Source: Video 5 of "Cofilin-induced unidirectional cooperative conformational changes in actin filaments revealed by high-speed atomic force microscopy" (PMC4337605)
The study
The authors use high-speed atomic force microscopy (HS-AFM) to watch purified actin filaments, lying on a positively charged lipid bilayer on mica, while the actin-binding protein cofilin acts on them. No cells are filmed.

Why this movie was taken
It is one of a set comparing filaments in different nucleotide states. Here rabbit skeletal muscle actin was pre-incubated so that most subunits should carry ADP and phosphate. The buffer holds 1 mM ADP, 10 mM Pi, 900 nM human cofilin 1 (His-tag removed) and 150 nM myosin S1, whose brief tilted binding is used to tell the filament's two ends apart. Nothing is fluorescent: the single panel is a surface height map (Z-scale 0-12 nm; brighter presumably means taller). Imaged at 2 frames/s, played at 3 frames/s. Where arrowheads appear, white refers to cofilin clusters, yellow to S1, magenta to S1 whose tilt is unclear. No clock, scale bar or arrowheads are seen in the first and last frames.

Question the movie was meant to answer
With filaments in this nucleotide state, does the cofilin-covered part of a filament change over time, and if so, how is that related to the filament's polarity?

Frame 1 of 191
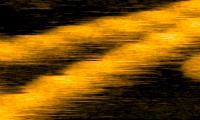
Two actin filaments lie side by side on the lipid bilayer and converge toward one end, with part of another object, possibly a third filament, entering nearby. Each filament is a two-stranded helix of actin subunits that all point the same way, so it has a barbed and a pointed end. The gently scalloped outlines probably reflect the helical crossovers, about 36 nm apart in bare actin.

From other work, cofilin binds cooperatively between neighbouring subunits, thickens the filament, and overtwists it, shortening the crossover spacing by about a quarter. It prefers ADP-actin and binds ADP-Pi subunits poorly, so the 10 mM phosphate here should hold much of the lattice in a resistant state without excluding cofilin entirely. The experiment asks whether a cofilin cluster can nevertheless change in length, and whether it does so toward one end. S1 should report polarity, because it tilts in a consistent direction when it binds.

At this moment most of both filaments is fairly even in height, with no unmistakable cluster boundary. The tallest patch sits on the lower-lying of the pair, near where they converge; it could be a small cofilin cluster, a transient S1, or contact between filaments. No tilted S1 is resolved, so polarity remains unassigned, and one frame cannot show growth.

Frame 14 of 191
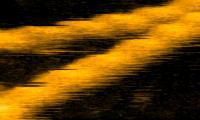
Myosin S1 is sampling the lower filament in short visits, while cofilin has built nothing recognisable yet. Three particles marked as S1 of unclear tilt land at different places along this filament, two of them very tall, and each is present in one scan and gone half a second later. Near the end of the interval, S1 marked on both of its flanks makes low protrusions that are also gone by the next scan. Such brief binding fits a motor head whose grip on actin is weakened by ADP, as known from other work, though the scanning tip could also dislodge it. The marking implies a readable tilt: the outer-flank protrusion reaches out toward the convergence, but one example cannot assign the barbed end.

The tall patch near the convergence has faded into the surrounding filament, so a stable cofilin cluster there now looks unlikely. A taller spot has appeared where the lower filament leaves the opposite side of the field; it could be a cofilin cluster or another S1, and only its persistence will tell. The remaining lattice looks unchanged, consistent with Pi-bearing subunits resisting cofilin, though seconds are too short to prove it.

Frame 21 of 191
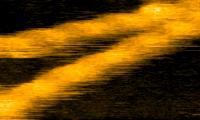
Myosin S1 is still making brief contacts, and cofilin has not established a cluster I can recognise. About midway through this interval, two S1s marked on the outer flank of the lower filament made low bulges, which were gone by the next scan. Both bulges reach outward and toward the convergence. Because S1 is known from other work to lean toward the barbed end, the barbed end may lie that way, but smearing along the fast-scan direction could produce the same slant, so I treat this as tentative.

The upper filament also gained a flank bulge, which vanished by the next frame; it was probably an unmarked S1. It now carries a compact tall spot near the convergence, absent one frame earlier. So sudden a rise suits S1 landing better than cofilin adding subunit by subunit, but one frame cannot decide. The tall spot at the lower filament's far side has fluctuated and looks weaker, and an S1 was marked beside it, so the case for cofilin there is unproven.

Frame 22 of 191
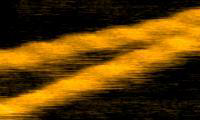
The actin lattice is essentially unchanged over this half-second step, and cofilin has still produced no sustained, taller stretch. Both filaments moved sideways together by a similar amount and kept their spacing and scalloped outlines. That points to a shift of the scanned area or sample drift, so positions have to be compared along each filament and the displacement is not filament motion.

Followed that way, the compact tall spot on the upper filament near the convergence is gone after a single frame. This strengthens the case for a brief S1 contact or a scanning-tip fluctuation and weakens the case for a cofilin cluster, which would normally outlast one scan. The modest crest on the lower filament near the convergence moved with its lattice, so it is probably part of the filament itself, such as a helical crossover, though a small bound patch is not excluded.

No new tilted S1 is readable, so the barbed-end assignment stays tentative.

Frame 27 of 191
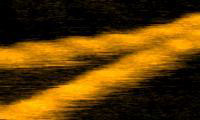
Neither filament builds a cofilin cluster I can recognise over these two and a half seconds: no stretch becomes persistently taller with a boundary that advances. The crests remain roughly evenly spaced along both filaments, with no obvious run of shortened crossovers, so nothing here shows the overtwisting cofilin is known to cause. This fits a lattice still largely protected by bound phosphate, though so short a wait could also simply precede a nucleation event.

The crest on the lower filament near the convergence persists in every scan, so it is not a fleeting S1. A helical crossover remains likeliest, but persistence alone cannot exclude a small cofilin patch that is not growing.

Away from the convergence, the filaments spread slightly apart, mostly within the first half-second. They are probably flexing on their loose electrostatic attachment to the bilayer, although scan distortion could contribute. No tilted S1 is readable, so polarity remains tentative.

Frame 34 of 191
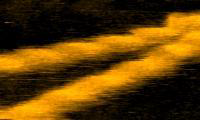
Cofilin still builds no recognisable cluster, while brief visitors land on both filaments. Half a second into this interval, a particle at or beyond the top of the 12 nm scale sits on the upper filament near the convergence, and it is gone one scan later. Cofilin is known from other HS-AFM work to add only about 1-2 nm (PMC11296705), so this was more likely S1 on top of the filament or a loose aggregate, and the lattice it left looks unaltered. A second later a marked S1 of unclear tilt stands tall on the lower filament, far from the convergence, and is also gone by the next scan.

In the latest scan the upper filament gains a blunt bulge on its outer flank near the convergence. S1 has probably landed there, but the abrupt edge could be a scan jump, and it gives no reliable tilt, so polarity stays tentative.

The lower filament's crest near the convergence persists without lengthening, again favouring a helical crossover. The cleft now reaches further toward the convergence while the opposite ends have drawn slightly closer, so the earlier spreading was reversible, probably flexing on the bilayer.

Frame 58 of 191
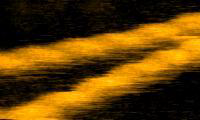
Myosin S1 gives its best polarity reading so far, while cofilin still forms no recognisable cluster after another 12 seconds. Three times within about three seconds, a marked S1 makes a low protrusion on the lower filament's outer flank at nearly the same place, close to the convergence; each lasts one scan and each reaches outward and toward the convergence. This agrees with the earlier pair and strengthens the case that the lower filament's barbed end lies that way, although smearing along the scan lines could bias every outer-flank S1 the same way. A marked S1 on the inner flank is blunter and harder to read, and several others on this filament sit too nearly on top, or leave too soon, to give a tilt.

Neither filament gains a lasting taller stretch, and the crests keep their bare spacing, so slow or rare nucleation on this phosphate-rich lattice looks more plausible, though subunit-scale binding could escape detection. The upper filament's blunt bulge is gone by the next scan, probably a departing S1 or a scan jump. A small tall spot there late on is equally brief.

The lower filament's crest near the convergence varies in height without lengthening. Near the convergence the filaments close together, then part and stay separated, probably shifting sideways on the bilayer.

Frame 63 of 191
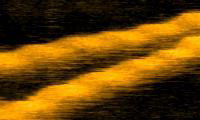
Cofilin still assembles no recognisable cluster over these two and a half seconds; the only clear binding event is another large, brief visitor. Half a second in, a particle near or beyond the top of the height scale sits about midway along the upper filament, and it is gone one scan later. As with the earlier tall particle, S1 or a loose aggregate fits better than cofilin. The actin beneath keeps its height and scalloping, so the visit seeded nothing visible. Its rounded shape gives no tilt, and polarity remains tentative.

A second later, the lower filament briefly bulges into the cleft near the convergence, then recedes within one scan. This could be S1 on its inner flank, sideways flexing or a scan jump. By the end, the lower filament lies slightly closer to its partner away from the convergence, probably still flexing on the bilayer. Its crests show no clear shortening of spacing, so cofilin-induced overtwisting remains undetected.

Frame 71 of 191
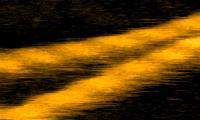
Myosin S1 twice marks out the lower filament's polarity in these roughly four seconds, while cofilin still builds no stretch I can call a cluster. One second in, and again a second and a half later, a marked S1 makes a low protrusion on the outer flank, midway along the filament, and is gone by the next scan. Both lean toward the convergence, like the earlier marked ones, which strengthens the idea that this filament's barbed end lies that way. Smearing along the scan lines could still mimic the lean, and the upper filament's polarity remains unassigned.

A very tall particle sits on the lower filament beside the first of these S1s. Half a second later something tall is caught on only a few scan lines in the cleft, and one scan after that a large particle sits on the upper filament away from the convergence, cut off along a straight edge. One mobile aggregate or separate visitors could explain this; they are too tall and brief for cofilin.

In the last two scans the lower filament's crest at the very edge of the field, nearest the convergence, stands slightly taller than before, while the upper filament does not. That could be cofilin just coming into view, but it is too small and recent to call.

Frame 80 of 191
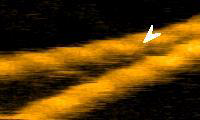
Cofilin has probably bound the lower filament near the convergence. About a second before the end of this interval, the crest there rises abruptly above its neighbours, after staying level for the whole movie, and it remains raised though fluctuating; the next crest, at the very edge of the field, has stood taller for a few seconds already. The authors' first cofilin mark then appears, pointing across the upper filament toward the newly raised crest. The marked position lies over the upper filament, but that filament has not changed height, so the lower one is the better candidate. Because the edge crest rose first, the cluster may have grown into view from beyond the field instead of nucleating here. One second of added height is short, and lasting thickening or closer crossovers would settle it.

A very tall particle sat on the upper filament near this site about two and a half seconds earlier and left by the next scan; the actin looked ordinary afterwards, so nothing shows that it seeded the cluster.

On the lower filament, a marked S1 of unclear tilt appears in two successive scans at slightly different places, then vanishes. It adds nothing to the tentative assignment of the barbed end toward the convergence, and the upper filament's polarity is unknown.

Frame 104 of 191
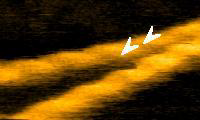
Cofilin is now holding a stable cluster on the lower filament and probably extending it away from the convergence. The first marked crest and the unmarked one at the field's edge stay clearly taller than the rest of the filament and than the upper filament for the whole interval. The authors' second mark appears about two and a half seconds after the first, one crest farther from the convergence, and both marks then stay put. That second crest is hardly taller than bare actin, but its distance to the first has shortened, from about nine-tenths of a bare crossover to about seven-tenths. So this half helix is probably overtwisted before it is filled. Other HS-AFM work, also with 10 mM phosphate, found that a bare half helix beside a cluster shortens first and gains cofilin after a lag (PMC11296705).

Two marked S1s, one before and one after the second mark, make faint protrusions on the lower filament's outer flank and are gone by the next scan. Both lean toward the convergence, again suggesting that the barbed end lies there, so cofilin would be spreading toward the pointed end.

Tall spots on the upper filament come and go within a scan, and away from the convergence it settles closer to its partner, probably flexing on the bilayer.

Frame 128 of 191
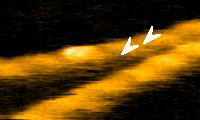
Cofilin keeps its cluster on the lower filament but gains no new mark over these twelve seconds, so it has been paused for about twenty seconds. The first marked crest and the one at the field's edge stay clearly taller than bare actin, while the second marked crest is still only faintly raised, and its shortened distance to the first persists. This is what a supertwisted half helix not yet full of cofilin would look like. Beyond it the crossovers keep their bare spacing. Bound phosphate could be slowing the next step, but unchanged marks cannot exclude exchange or growth of a few subunits.

About three and a half seconds in, a marked S1 makes a blunt bulge on the lower filament's inner flank, well beyond the second mark; half a second later material spans the cleft there, then clears. A transient S1 bridge or sideways flexing could explain it; stable crosslinking cannot. Another marked S1 of unclear tilt visits this bare stretch about three seconds later, again for one scan.

The upper filament takes only brief visitors: two very tall ones away from the convergence, one mid-interval and one in the latest scan, rise too high for cofilin's roughly 1-2 nm. No tilt is readable on it, so its polarity stays unassigned.

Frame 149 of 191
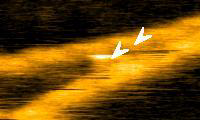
Cofilin is filling the second marked half helix of the lower filament, although the authors add no mark in these ten seconds. Within the first second this crest rises from near-bare height to almost that of the first and stays up, more than twenty seconds after its mark appeared. Over the same interval the next crossover, beyond the second mark, closes from its bare length to about two-thirds to three-quarters of it, with its own crest still low. The overtwist has therefore probably run ahead into the next half helix. From other HS-AFM work such shortening precedes cofilin filling on the pointed-end side, with or without phosphate (PMC11296705). The apparent pause is thus not a standstill.

The marked stretch toward the convergence now breaks up along scan lines in occasional scans and recovers, probably a loosened filament moving under the tip.

Marked S1s of unclear tilt touch only the unmarked part of the lower filament, each for one scan. On the upper filament the earlier tall spot is gone by the next scan, and a very tall particle later sits beside the marks for one scan. Bulges on both filaments vanish as fast. In the latest scan material closes the cleft beside the cluster, topped by a tall object; one scan cannot establish a crosslink.

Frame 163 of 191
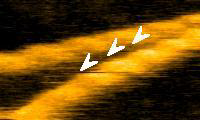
Cofilin's cluster on the lower filament has extended by one more half helix, away from the convergence. A third mark joins the other two in the first half-second, about 32 seconds after the second, and all three keep nearly the same places. The two older marked crests stand clearly taller than the neighbouring actin. The newest is raised only for a second or two and then looks near bare, so cofilin there is probably still sparse or exchanging. The crossovers within the cluster are now about 25-35% closer together than bare ones on this filament, as expected of overtwisting. The next crossover beyond the third mark still has its bare length.

A marked S1 on the bare stretch of this filament makes a low protrusion on the outer flank and leans toward the convergence, like the earlier ones. The barbed end thus probably lies there, so this growth would run toward the pointed end. Another S1, tall and of unclear tilt, sits at the newest crest for one scan. From other work with the same class of lipid bilayer and 10 mM phosphate, phosphate hinders a cluster's start more than its growth (PMC11296705), so slow spreading alone does not prove phosphate resistance.

The material closing the cleft clears within a second, so it was no stable crosslink. A later blunt bulge on the upper filament also vanishes, probably S1 or a scan jump.

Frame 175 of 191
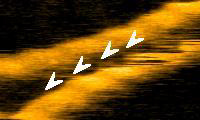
Cofilin has probably spread one step further along the lower filament, again away from the convergence. A fourth mark appears four and a half seconds into this interval, 11 seconds after the third, so this step came much faster than the 32 seconds before it. At the same time the third marked crest climbs to the height of the older ones and stays there. The fourth is only slightly raised, and the crossover leading to it has begun to shorten but is not yet as close as those within the cluster. Crossovers thus tighten and crests then fill in order along the filament, which fits cooperative binding at the cluster's edge. If the tentative S1 reading is right, that edge faces the pointed end.

Toward the convergence, the lower filament becomes broken and stepped along scan lines, recovers substantially, then looks disrupted again. It is probably loosely attached and shifting as the tip passes; the recovery argues that the first breaks were not severing, but the latest needs another scan.

A very tall particle visits the upper filament two seconds in. In the next two scans but one, marked S1s of unclear tilt sit tall on the lower filament, first at the third crest and then far out on bare actin. None lasts beyond a scan, too brief for a cofilin cluster.

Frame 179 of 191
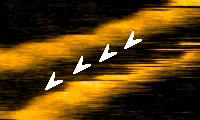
The cofilin-marked lower filament is losing its steady hold on the bilayer toward the convergence, while the cluster itself gains no visible length over these two seconds. Half a second in, that stretch is scanned as one continuous filament with tall crests, so the disruption in the last note was not severing. It then becomes stepped in three successive scans and ends as thin streaks, displaced away from the upper filament. The part farther from the convergence stays whole and in place, so this is not simple drift of the whole field.

The likeliest cause is sideways flapping of a weakly held stretch as the tip crosses it. From other work, cofilin makes filaments more flexible and can promote severing near cluster boundaries, so a real break is possible, but no clean, lasting gap shows it.

The four marks gain no neighbour, though the two oldest are shifted slightly. With their actin so disrupted, cofilin loss or retention there cannot be judged. No tilted S1 is readable, so polarity stays tentative.

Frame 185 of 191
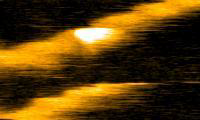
The cofilin-marked lower filament has lost its part toward the convergence in the last half-second, but one scan cannot tell severing from a stretch that swung out of the tip's path. One scan earlier it ran continuously to the convergence, with a row of tall, closely spaced crests beside the four marks, and the fourth crest had by then risen too, as expected of a cofilin-bound stretch. Now there is bare bilayer where the near part lay, while the part farther away stays put.

The stretch had been broken and displaced in several of the preceding scans, moving steadily away from the upper filament, and had recovered each time. That history favours a loosely held filament being moved. The remnant's flat upper edge also suggests that the piece shifted mid-scan, so it need not mark a broken end. A true break remains possible: from other work, cofilin-bare boundaries sever readily, the pointed-end side faster than the barbed (PMC7961102). However, the remnant seems to end beside the older crests, inside the cluster, not at its newest edge.

The marks also disappear, which alone does not mean cofilin left. A very tall particle lands on the upper filament in the same scan, but similar visitors have broken nothing.

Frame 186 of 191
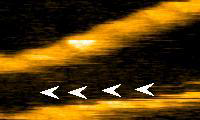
The cofilin-marked lower filament runs unbroken again, so its missing stretch had most probably swung out of the tip's path and not severed. Half a second later it extends from its far side past all four marks toward the convergence, though along a new line. Near the convergence it now lies roughly 40 nm farther from its earlier course, taking a bare crossover as 36 nm, whereas the upper filament has moved only a few nanometres. This is therefore a sideways swing of the lower filament on the bilayer, on top of a small shared drift. A severed piece rejoining so neatly is unlikely. The filament remains stepped and streaked near the convergence, so it is still loose, and a break within that stretch cannot be fully excluded.

The four marks return, redrawn along the new course, without a fifth. That gives no evidence of further cluster growth, and the distorted crests do not allow a fair test of height or crossover spacing in this scan.

The tall object on the upper filament is already smaller and cut off abruptly, as expected for a particle leaving or being displaced. Polarity gains no new evidence.

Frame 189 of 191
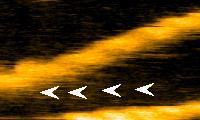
The cofilin-marked lower filament is intact and again lies steadily on the bilayer toward the convergence, strengthening the case that its earlier gap was a loose stretch swinging away, not severing. Some streaking remains half a second in, but the next two scans show one continuous filament.

Once it is steady, its crests stand clearly taller than the upper filament's in the same scan and lie about a quarter closer together. Both are the signature of cofilin known from other work (1-2 nm taller, crossovers about 25% shorter; PMC11296705), so cofilin still covers this stretch, and the swing did not strip it off. The upper filament, with even height and ordinary spacing, serves as bare actin beside it. Both filaments have drifted together while the four marks stayed put, so the marks no longer locate individual crests. The part beside the newest mark has left the field, and further growth at that edge cannot be judged.

The upper filament loses its tall particle within half a second. It then gains a blunt outer bulge away from the convergence in the latest scan, probably S1 or a scan jump, with no readable tilt. Polarity therefore stays tentative.

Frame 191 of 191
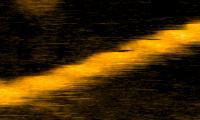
The cofilin-covered filament drifts out of view in this last second, so the movie ends without showing whether its cluster keeps growing, stops or severs the filament. Both filaments slide the same way. Halfway through, only a short piece of the lower filament near the convergence remains, its crests still taller than the upper filament's, as expected if cofilin is still bound there. The marks vanish because their filament is leaving, not because cofilin has come off.

The upper filament stays scalloped and fairly even in height, with crossovers at their ordinary spacing and no lasting thick stretch, so it serves as a bare-actin comparison. Its blunt outer bulge is gone within half a second, again suggesting brief S1 contact or a scan jump.

Overall, cofilin came into view at the convergence side of the lower filament and spread along it one half helix at a time, always away from the convergence, with crossovers tightening and crests then rising. That is probably toward the pointed end, but the S1 lean behind that polarity could partly be scan smearing, and the cluster's other boundary never came into view.

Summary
Actin filaments are polar two-stranded helices. From other work, cofilin binds them cooperatively, adding 1-2 nm of height and shortening the helical crossover by about a quarter (PMC11296705), while phosphate-bearing subunits resist it. Here two filaments lay loosely on the bilayer, flexing sideways. For about 35 s neither showed a cofilin cluster, while S1 and very tall particles made visits of mostly a single scan. At about 35 s the lower filament's crest at the edge of the field nearest the convergence became taller, and at about 39 s the next crest followed, so the cluster may have grown in from beyond view. The authors' first mark came at 39.5 s and a second at 42 s. The third came at 74.5 s and the fourth at 85.5 s, each one half helix farther from the convergence. All belong to the lower filament; the upper one stayed bare. From about 82 s the lower filament's stretch toward the convergence swung loosely and vanished for one scan at 92 s. By 93.5 s it was continuous again, so it had not severed within view, and its crests were still tall and closely spaced. It then drifted out of view.

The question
Yes for growth, probably for direction. The cofilin-covered part grows: the marks rise from one (frame 80) to two (85), three (150) and four (172), and height and spacing agree. Crests rise in order from the convergence side (edge crest from about frame 70, then about 78, 130, 165 and 180). The crossover between the second and third marked crests shortens from about 41 to 26-30 pixels, while the upper filament keeps about 38-44. The direction is probably toward the pointed end: all eleven marked S1s on the lower filament's outer flank (frames 12 to 155) lean toward the convergence, the likely barbed side. Scan smearing could mimic that lean, and the few on the inner flank are less clear. The cluster's other boundary lay outside the field, so strictly one-way growth is not proven.

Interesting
1. Overtwisting seems to run ahead of filling. The second crossover shortens within seconds of its mark, but its crest becomes tall only about 20 s later, and the next crossover shortens before its crest rises. Other HS-AFM work saw the same order on the pointed-end side, also with 10 mM phosphate (PMC11296705). Intervals between marks of 2.5, 32.5 and 11 s would then reflect waiting for cofilin to fill a tightened half helix, or local phosphate. Confidence is moderate for the order and low for the cause. Lag times could be compared on many filaments with phosphate and cofilin varied.

2. The marked filament repeatedly swings loose beside its older marks, while the bare neighbour does so much less. Cofilin could soften actin or weaken its charge-based hold on the bilayer. Confidence is low, since tip force could do the same. Filament fluctuations could be measured with and without cofilin at several tip forces and lipid charges, or by fluorescence without a tip.

3. The neighbouring filament shows no lasting thick stretch in the same solution. Rare, chance nucleation or differing phosphate content could explain it; other work suggests phosphate hinders a cluster's start more than its growth (PMC11296705). I am fairly confident of the difference in view but not of its cause, because one pair is too few. Nucleation could be counted per filament length at graded cofilin and phosphate concentrations.

